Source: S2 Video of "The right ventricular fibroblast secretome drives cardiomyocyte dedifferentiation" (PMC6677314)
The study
The authors collect medium conditioned by cardiac fibroblasts from the right ventricle of calves with pulmonary hypertension caused by hypobaric hypoxia. They put it on ventricular myocytes freshly isolated from healthy adult rats and test how factors released by the fibroblasts affect the myocytes in culture.

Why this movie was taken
It shows a late time point of a long-term culture. Adult rat ventricular myocytes, plated on laminin, were kept in the pulmonary hypertension conditioned medium with 1% fetal calf serum added, and filmed after 26 days of exposure. Single panel, transmitted light without fluorescent markers; it looks like phase contrast, which the paper uses for other culture imaging. The caption gives 4X magnification. No scale bar or clock is printed; the frame interval and real duration are not stated, and many frames in the file are repeats. No untreated control is shown in this movie.

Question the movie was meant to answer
After 26 days in this medium, what do the cells look like, how are they arranged, and what, if anything, do they do during the recording?

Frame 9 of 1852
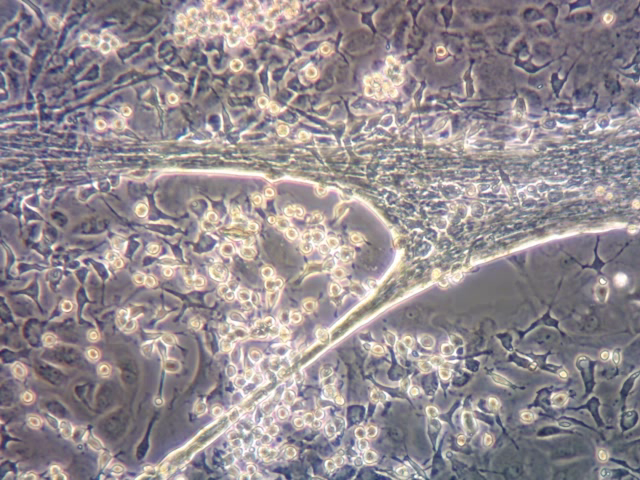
Adult ventricular myocytes normally work as rod-shaped, striated cells, joined end to end by intercalated discs: an action potential lets calcium in, the sarcoplasmic reticulum releases more, and the sarcomeres shorten together. Isolation cuts those junctions. In other long-term cultures with serum, surviving myocytes often lose their rod shape, spread, and may rebuild contacts and beat, while a few carried-over fibroblasts or other stromal cells can multiply. Here the experiment asks what 26 days of signals from hypertensive-heart fibroblasts, plus 1% serum, leave behind, and whether any of it still contracts.

The culture has become a mixed, multilayered community with no obvious classic rod-shaped myocytes. Many elongated cells have aligned and packed into a thick, branching cord, whose smooth, concave free edges and taut narrow arm suggest that it is under tension, probably from cell contractility and deposited matrix. Around it, flat, spread cells with visible nuclei lie beneath or beside dark spindle-shaped and star-shaped cells with long processes, and clusters of small, rounded, refractile cells sit on top, either weakly attached, dividing or dying. Without markers, shape cannot separate dedifferentiated myocytes from stromal cells, and a single frame cannot show beating; the cord is the place to look for it.

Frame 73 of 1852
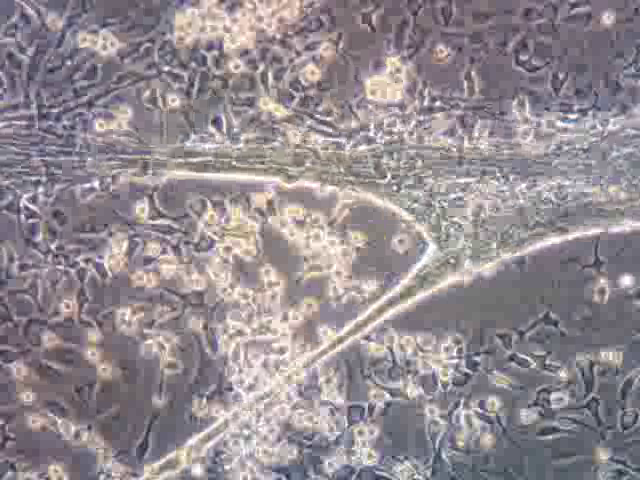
The cord has just pulled sharply toward its broad, cell-packed side. After showing no clear movement through frame 62, by frame 73 the fork where the narrow arm joins has been drawn well along the cord's axis, and the arm appears to be stretched after it. The rounded and spindle-shaped cells beside it stay in place, so this is not a stage shift, and the cord must be only loosely attached to the dish here. Coarse compression blurs cell detail, but not this displacement.

Such an abrupt, directed pull favours a twitch: probably myocyte-derived cells within the cord, coupled electrically, releasing calcium and shortening together, while any stromal cells and matrix transmit the force. Slow fibroblast traction fits less well, although repeated frames make the true speed uncertain. A torn attachment could also cause recoil, and the force may come from beyond the field. Relaxation back to the starting position, then repetition, would establish beating.

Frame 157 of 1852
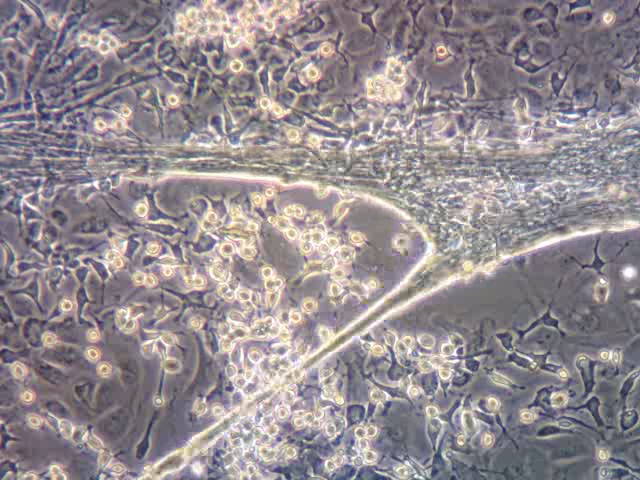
The cord is beating: it relaxed fully, rested, then contracted again. The fork had slid most of the way back toward the narrow arm by frame 89, was at rest by 101 and stayed there through 141. By 145 it had been drawn about a third of the way again, and by 157 it had reached the same point as in the first pull. This return rules out recoil from a torn attachment and makes slow fibroblast traction very unlikely.

During relaxation, calcium is probably pumped back into the sarcoplasmic reticulum and expelled by sodium-calcium exchange, so the sarcomeres release while the stretched arm and matrix pull the cord back. The equal excursions suggest that much the same group of coupled, myocyte-derived cells is recruited each time, perhaps by spontaneous pacemaking, since no stimulation is described.

A rounded cell is covered by the relaxed edge and exposed again in contraction, supporting loose attachment here. Neighbouring spread cells show no comparable shortening. Two contractions do not yet establish a regular rhythm.

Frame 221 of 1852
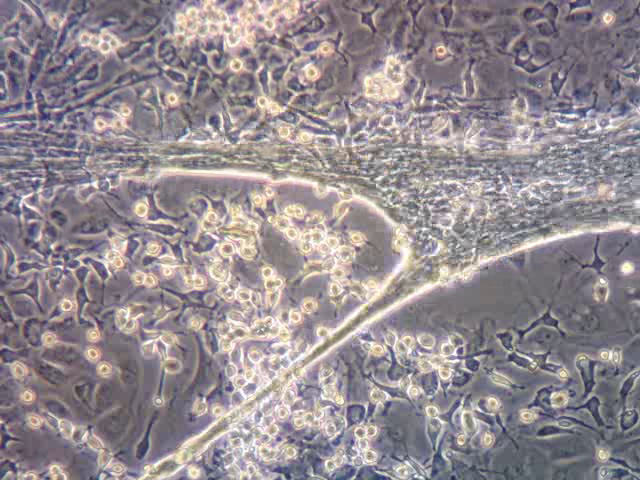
The cord has completed its second beat and is now relaxing from a third. The fork returned to rest by frame 165 and stayed there through 209. By 213 it had been pulled as far as in the first two beats, and by 221 it had slid back to about a quarter of that excursion.

The three onsets fall 68 to 72 frames apart, with a long quiet phase between them, so the cord now looks rhythmic, although repeated frames prevent conversion to a rate. This pattern fits spontaneous pacemaking: probably some myocyte-derived cells depolarise slowly during rest, or release calcium spontaneously, until an action potential spreads through gap junctions. Electrical activity and calcium are not measured here.

A fan of elongated cells at the far end of the upper strand shifts slightly the opposite way during the pull. The cord's own traction would drag them toward the broad side, so probably another contracting group beyond the view is activated together with it. The spread and rounded cells beside the fork stay still.

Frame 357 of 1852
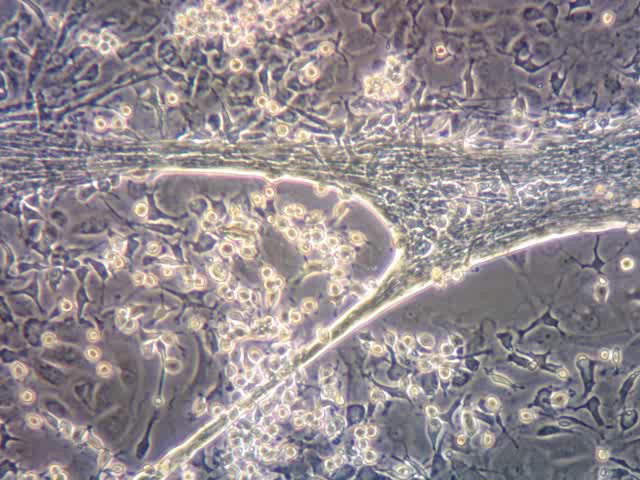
The cord finished relaxing from its third beat, made a fourth, and is now resting. The fork was back toward the narrow arm by frame 233 and stayed there through 273. From 277 to 289 it sits about a fifth of a full excursion toward the broad side, and it is at rest from 297 through 357. The third beat passed through a similar position while relaxing, so the peak of the fourth was probably skipped in the recording; a truly weaker beat cannot be excluded.

The fourth movement begins 64 frames after the third, close to the earlier spacing, which strengthens the case for a steady internal pacemaker over chance, isolated twitches. Which cells set the pace, and by what current or calcium release, remains unknown.

The fork returns to the same resting place each time, so the cord's attachments and elastic matrix probably carry the repeated load without slipping. The spread and rounded cells beside it still show no comparable contraction.

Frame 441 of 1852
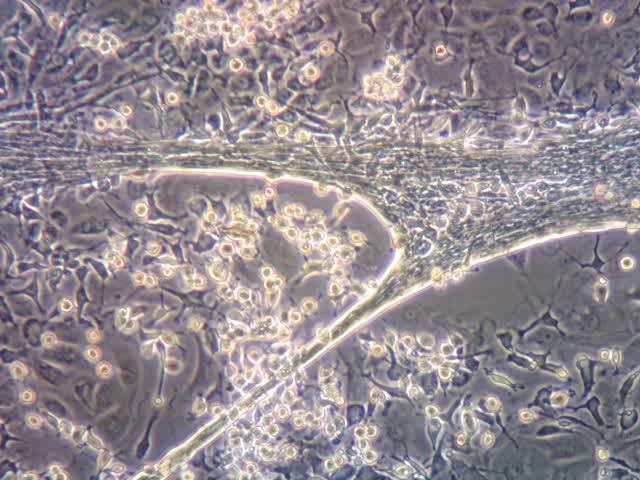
The cord made a fifth beat early in this interval and has rested since. At frame 361 the fork is drawn toward the broad side by nearly half of a full excursion, partly exposing the rounded cell; by 369 only a trace of the pull remains, and from 381 through 441 the cord is at rest.

This beat began 84 frames after the fourth, against 64 to 72 before. Spontaneous pacemaking therefore continues with modest variation: slow depolarisation, or spontaneous calcium release, in the myocyte-derived cells probably took a little longer to reach threshold, although repeated frames could also stretch the gap.

The pull caught here is smaller than the first three. The near-relaxed view follows within eight frames, so the peak may have fallen between distinct images; recruitment of fewer cells is possible but not established. The cord shows no slackening or detachment, and the dish-attached cells beside it remain still.

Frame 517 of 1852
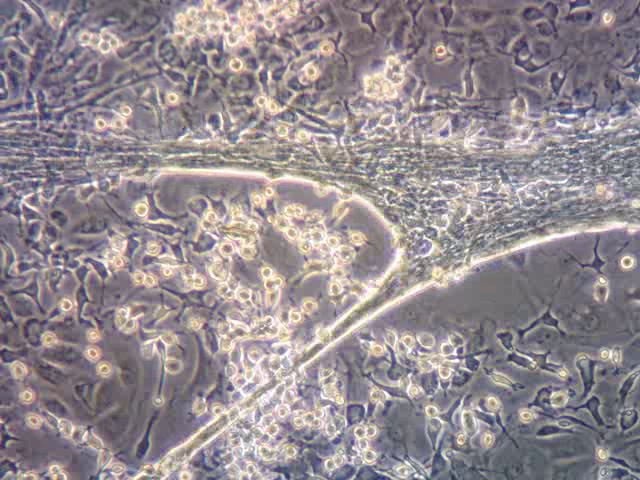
The cord keeps beating, with two contractions in this interval. At frame 445 the fork is drawn almost the full excursion toward the broad side, uncovering the same rounded cell; it is still about halfway out at 453 to 457, and at rest from 465 through 497. At 501 it is pulled again, reaching the full excursion by 509, and by 517 it is nearly relaxed.

The first onset comes 84 frames after the previous beat, the second only 56 frames later, the shortest cycle so far. Probably the pacemaker reached threshold early, or a second group of cells fired first; repeated frames could also distort the spacing.

The early beat still pulls the full distance. That suggests that much the same myocyte-derived group was recruited, and that their sarcoplasmic reticulum had refilled with calcium despite the shorter rest. Calcium is not measured here. The dish-attached cells beside the cord still show no contraction of their own.

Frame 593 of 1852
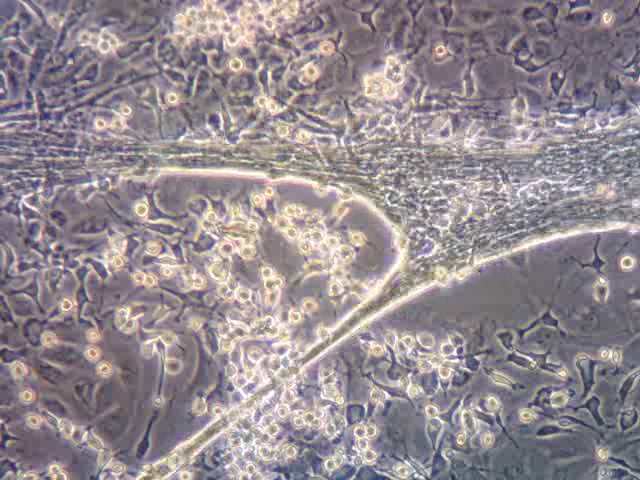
The cord rested, beat strongly, and has almost relaxed again. The fork stayed at rest through frame 581; at 585 it is drawn almost the full excursion toward the broad side, exposing the rounded cell, and by 593 only about a tenth of that pull remains, with the dish-attached cells unmoved.

This cycle is 84 frames, as before the early beat. No compensating long pause followed that beat, so it probably reset the pacemaker, as expected if it arose in the pacemaker cells or invaded them; this remains a guess, because repeated frames limit timing.

The cell inside the cord beside the fork and the cells on its edge move with the fork, whereas cells far into the broad side move only about half as far. The tissue between them must shorten, so contractile, myocyte-derived cells probably lie within this visible part of the cord rather than only beyond it.

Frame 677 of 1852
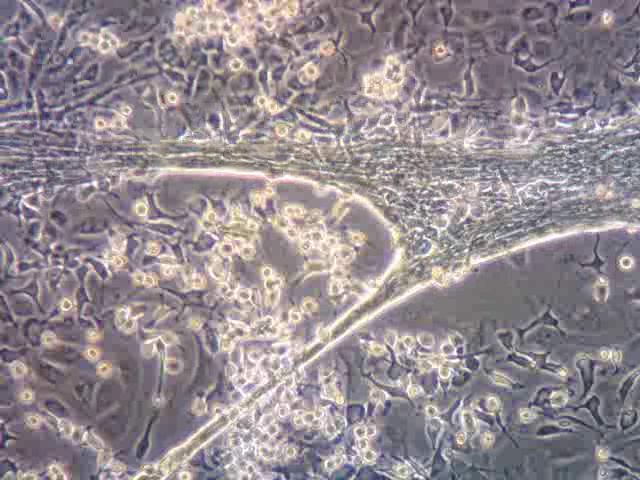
The cord relaxed, rested, and made another strong beat that is just over. The fork is at rest from frame 605 through 665; at 669 it is drawn almost the full excursion toward the broad side, exposing the familiar rounded cell, and by 677 it lies at rest again.

This beat began 84 frames after the previous one, the same cycle as before, so spontaneous pacemaking in the myocyte-derived cells, with reliable spread through their coupling, fits this stretch well. Repeated frames still prevent conversion to a rate.

The cord went from near-full pull to rest within about eight frames, which points to quick calcium removal helped by elastic recoil of the arm and matrix, though skipped images could exaggerate the speed. The exact return, with no slackening, indicates that the arm and its attachments still hold tension. The dish-attached cells beside the cord do not contract.

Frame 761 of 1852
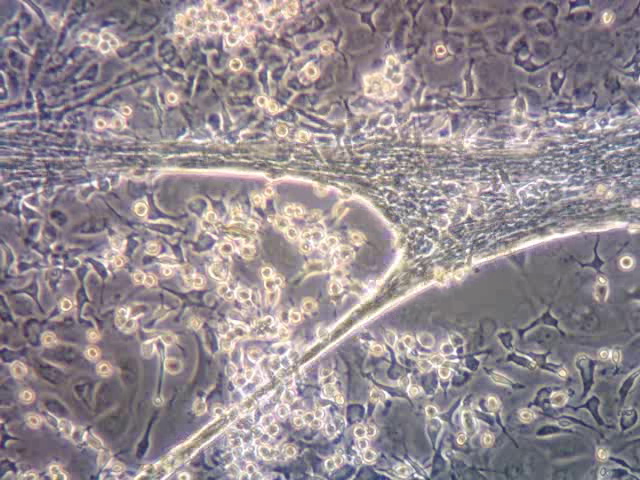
The cord rested, beat again, and is at the tail of that beat. The fork, the cell inside the cord beside it and the rounded cells on its edge hold their resting places through frame 749. At 753 they are pulled more than half the full excursion toward the broad side, uncovering the familiar rounded cell, and by 761 only a slight displacement remains.

Three successive cycles have now lasted 84 frames each, so the pacemaker is steady over this stretch, and impulses are reaching enough coupled myocyte-derived cells to move the cord every time. Repeated frames may make the spacing look more exact than it is.

The pull caught at 753 is smaller than the previous two. Only one distinct contracted view was recorded, so it may lie off the peak, and weaker recruitment or a smaller calcium release cannot be inferred. The dish-attached cells remain still.

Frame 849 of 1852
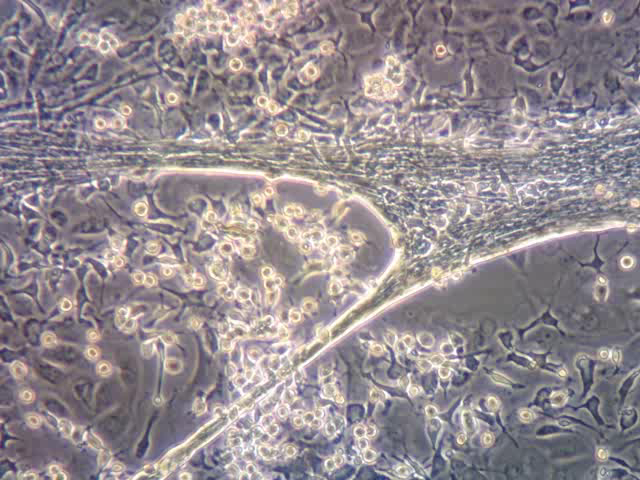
The cord finished relaxing and makes no beat in the rest of this interval. The slight displacement at frame 761 persists to 769; from 773 through 849 the fork, the cell inside the cord beside it and the rounded cells on its edge hold their resting places.

About 96 frames have passed since the last beat began, so the next is now late compared with the 84-frame cycles before it. Probably the pacemaker cells are depolarising more slowly, or an impulse fired but failed to recruit enough coupled myocyte-derived cells to move the cord. Repeated frames could also lengthen the gap, and a delay this small says little on its own.

The unchanged resting position and taut arm argue against lost anchorage. The dish-attached cells beside the cord still show no contraction.

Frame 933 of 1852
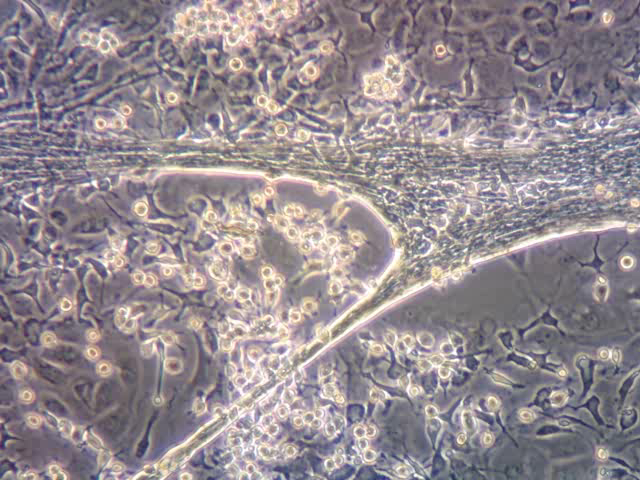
The cord beat once, late, and is resting again. At frame 861 the fork is drawn nearly half of a full excursion toward the broad side, partly uncovering the rounded cell; a trace of the pull remains from 865 to 877, and from 881 through 933 the cord is at rest.

This beat began 108 frames after the previous one, longer than the 84 of recent cycles. A single failed impulse from a steady pacemaker should give about 168, so the pacemaker itself probably fired late, through slower depolarisation or a delayed calcium release in the myocyte-derived cells. Repeated frames may also have stretched the gap.

The contracted position was recorded only briefly, so the true peak may have been larger. The cord keeps its shape and taut arm between beats, so matrix and steady cell tension, rather than twitching, probably maintain its form.

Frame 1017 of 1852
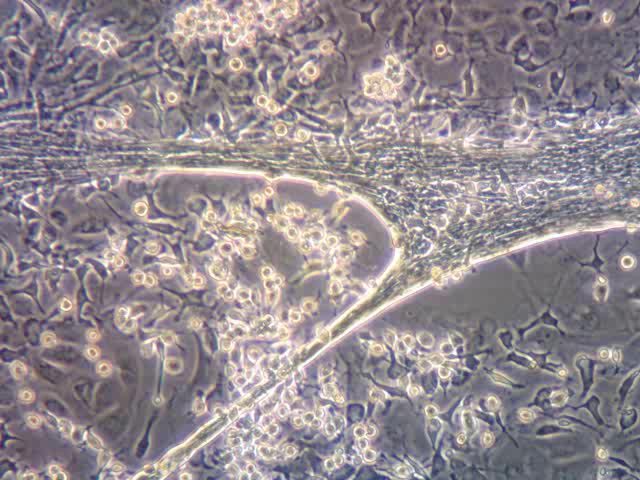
The cord has made another full beat, so the myocyte-derived cells are still recruited strongly. At frame 945 the fork is pulled far toward the broad side, as far as in the early beats, straightening the arm and uncovering the same rounded cell. From 949 to 961 about a fifth of that displacement remains, and from 965 to 1017 the cord is at rest.

The cycle is 84 frames again after the late beat before it, so the delay did not persist. The full excursion argues against progressive weakening: the smaller pulls recorded at 753 and 861 were probably caught off their peaks.

Full relaxation to the same position suggests that calcium removal and elastic recoil remain effective; the flat stretch at a fifth of the pull may be repeated images rather than held tension. The dish-attached cells beside the cord show no contraction.

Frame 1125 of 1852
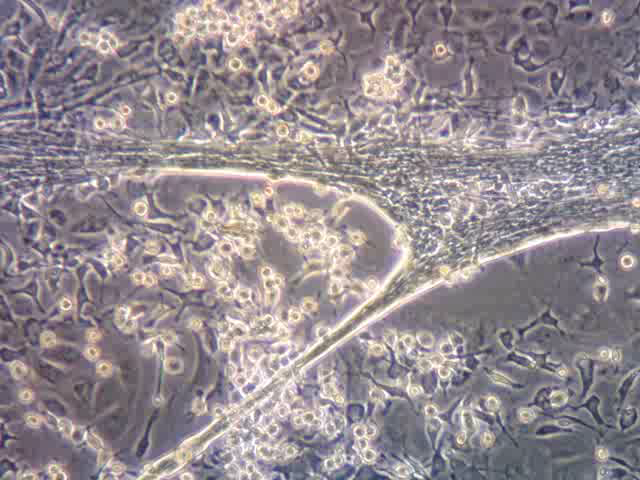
The cord has made another full beat and is relaxing from a second, so its myocyte-derived cells are being recruited repeatedly and strongly. From frame 1029 to 1037 the fork is pulled as far as at 945, exposing the same rounded cell; it is at rest from 1049 through 1113, pulled fully again at 1117 to 1121, and by 1125 only about a quarter of that excursion remains.

The cycles are 84 and 88 frames, near the usual spacing, so spontaneous pacemaking with reliable spread through coupled cells fits this stretch, although repeated frames limit timing.

At full pull, the broad side shortens by roughly 8 per cent between the fork and its far visible part, while the upper strand lengthens by about 7 per cent. The broad side is therefore probably the contractile part in view, and the strand is stretched by it. The dish-attached neighbours beside the fork remain still.

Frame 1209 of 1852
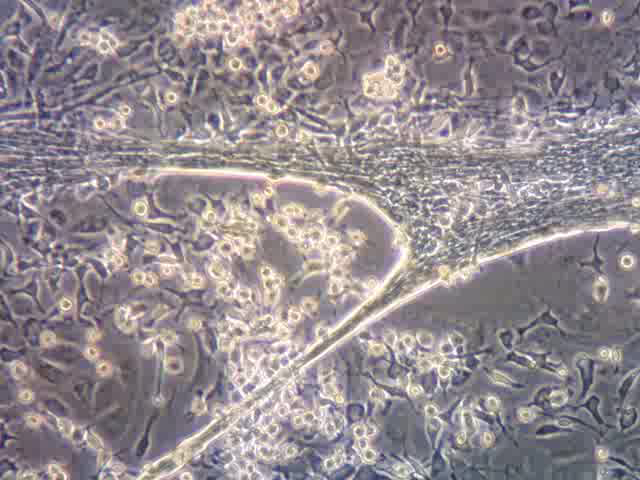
The cord finished the beat underway at frame 1125, rested, and is now relaxing from another. The fork stayed at about a quarter of full displacement through 1137, was at rest from 1141 through 1197, was pulled the full excursion at 1201 to 1205, and by 1209 had slid back to about a fifth of it. The pause at a quarter during the first relaxation may be repeated images rather than held tension.

The last four cycles are 84 to 88 frames, so spontaneous pacemaking in the myocyte-derived cells, with reliable spread through their coupling, fits best. Each time the cord pulls the same distance, as expected if an all-or-none action potential recruits much the same coupled group.

The fork, the cell inside the cord and the cells on the outer edge return together to their resting places. The dish-attached cells beside them remain still.

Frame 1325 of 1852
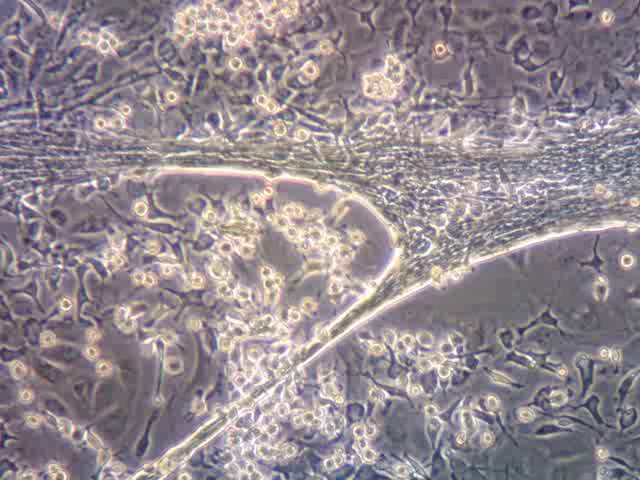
The cord relaxed from the beat that began at frame 1201 and shows no further contraction. The fork lingers at about a fifth of the pull through 1221; from 1225 through 1325 it, the cell inside the cord beside it and the rounded cells on the outer edge hold their usual resting places.

Some 124 frames have passed since that beat began, the longest rest so far. Not even the small residual displacement that has followed other beats appears, so the pacemaker is probably late, or an impulse fired but failed to spread through the coupled myocyte-derived cells. A single failed impulse would bring the next beat about 168 frames after the last; a sooner beat would favour a late pacemaker. Repeated frames could lengthen the gap.

The cord again returns without slackening, so its matrix and attachments probably still hold resting tension. The dish-attached cells show no contraction.

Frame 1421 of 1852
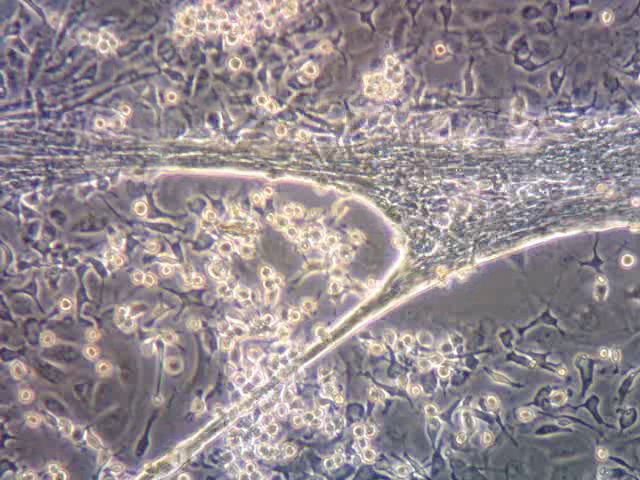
The cord has made another near-full beat and is relaxing from a further one, so the preceding quiet did not reflect lost excitability. From frame 1329 to 1337 the fork is drawn almost as far toward the broad side as in earlier full beats, uncovering the same rounded cell, and at 1341 to 1345 it is still well out. It is at rest from 1349 through 1409, pulled about half the full distance at 1413 to 1417, and by 1421 only about a seventh remains.

The first beat began 128 frames after the one at 1201, roughly one and a half usual cycles. A single dropped impulse from a steady pacemaker would predict nearer 168, so the myocyte-derived pacemaker itself probably fired late. The next cycle, 84 frames, is back to the usual spacing. The half-sized pull may be an off-peak view. The dish-attached cells remain still.

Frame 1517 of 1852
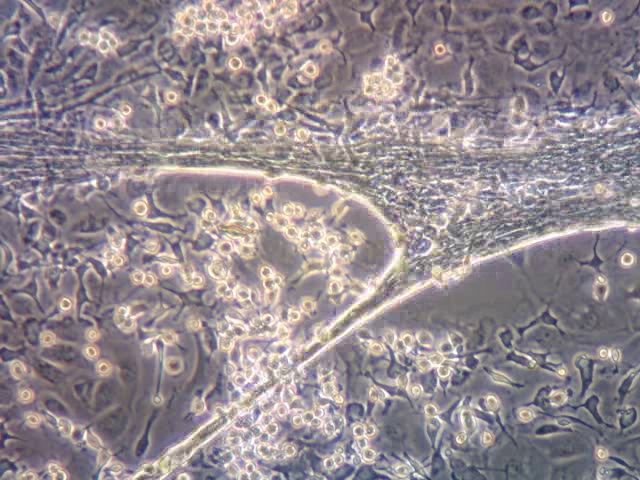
The cord finished the small movement seen at frame 1421, rested, and made another full beat. The fork, the cell inside the cord beside it and the rounded cells on the outer edge are back in their resting places from frame 1433 through 1493. From 1497 to 1509 the fork is pulled about two fifths of the way toward the broad side, at 1513 it reaches the full excursion, exposing the familiar rounded cell, and by 1517 it has relaxed almost completely.

The last two cycles are 84 frames each, so the myocyte-derived pacemaker has resumed its usual spacing after the late beat. Because frames repeat, the spacing is approximate.

Return from a full pull within four frames is faster than in most earlier beats, so the recording probably skipped part of this relaxation, and the speed of calcium removal cannot be judged from it. The dish-attached cells remain still.

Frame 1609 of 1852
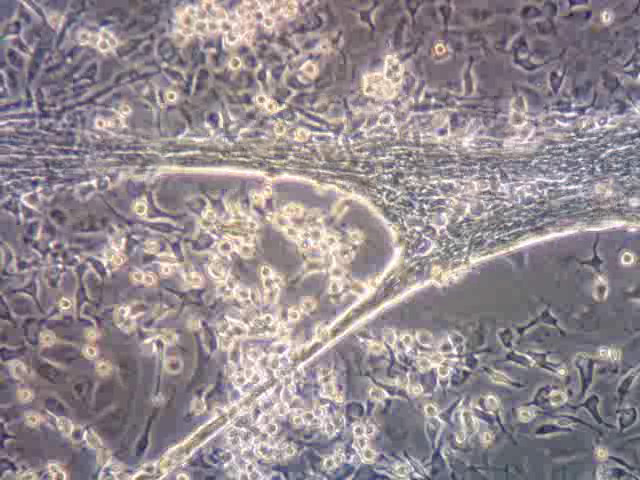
The cord rested, made another strong beat, and has already relaxed. The fork, the cell inside the cord beside it and the rounded cells on the outer edge held their resting places through frame 1597. At 1601 to 1605 they are pulled almost the full excursion toward the broad side, exposing the familiar rounded cell, and at 1609 they are back to within a trace of rest.

This beat began 104 frames after the previous one, longer than the usual 84, so the myocyte-derived pacemaker probably fired late again, as it did before 861 and 1329. A failed impulse would have given about twice the usual cycle. Repeated frames could account for part of the delay.

The strength of the pull shows that recruitment through the coupled cells is intact. The unchanged resting shape shows that attachment and tension persist; the dish-attached cells beside the cord do not contract.

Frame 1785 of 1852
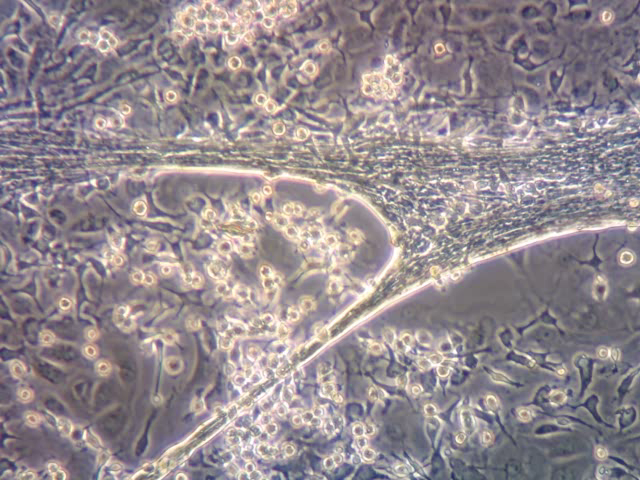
The cord is at rest for most of this interval, and probably made one beat whose peak was not recorded. After a trace of the last beat faded by frame 1625, the cord held its place through 1689. From 1693 to 1705 the upper strand sits slightly toward the broad side, and from 1709 to 1725 the fork's outer edge does too, by about a twentieth of a full pull. All are at rest again from 1729 through 1785.

An equal trace followed the beat at 861, so this is most likely the edge of a contraction otherwise skipped among repeated images, some 92 frames after the one at 1601. A weak twitch is the alternative. Either way, the myocyte-derived pacemaker had probably not fallen silent.

The sharper resting views show elongated elements running along the cord and narrow arm, with a less ordered mesh at the fork, as expected if resting tension aligns cells and matrix.

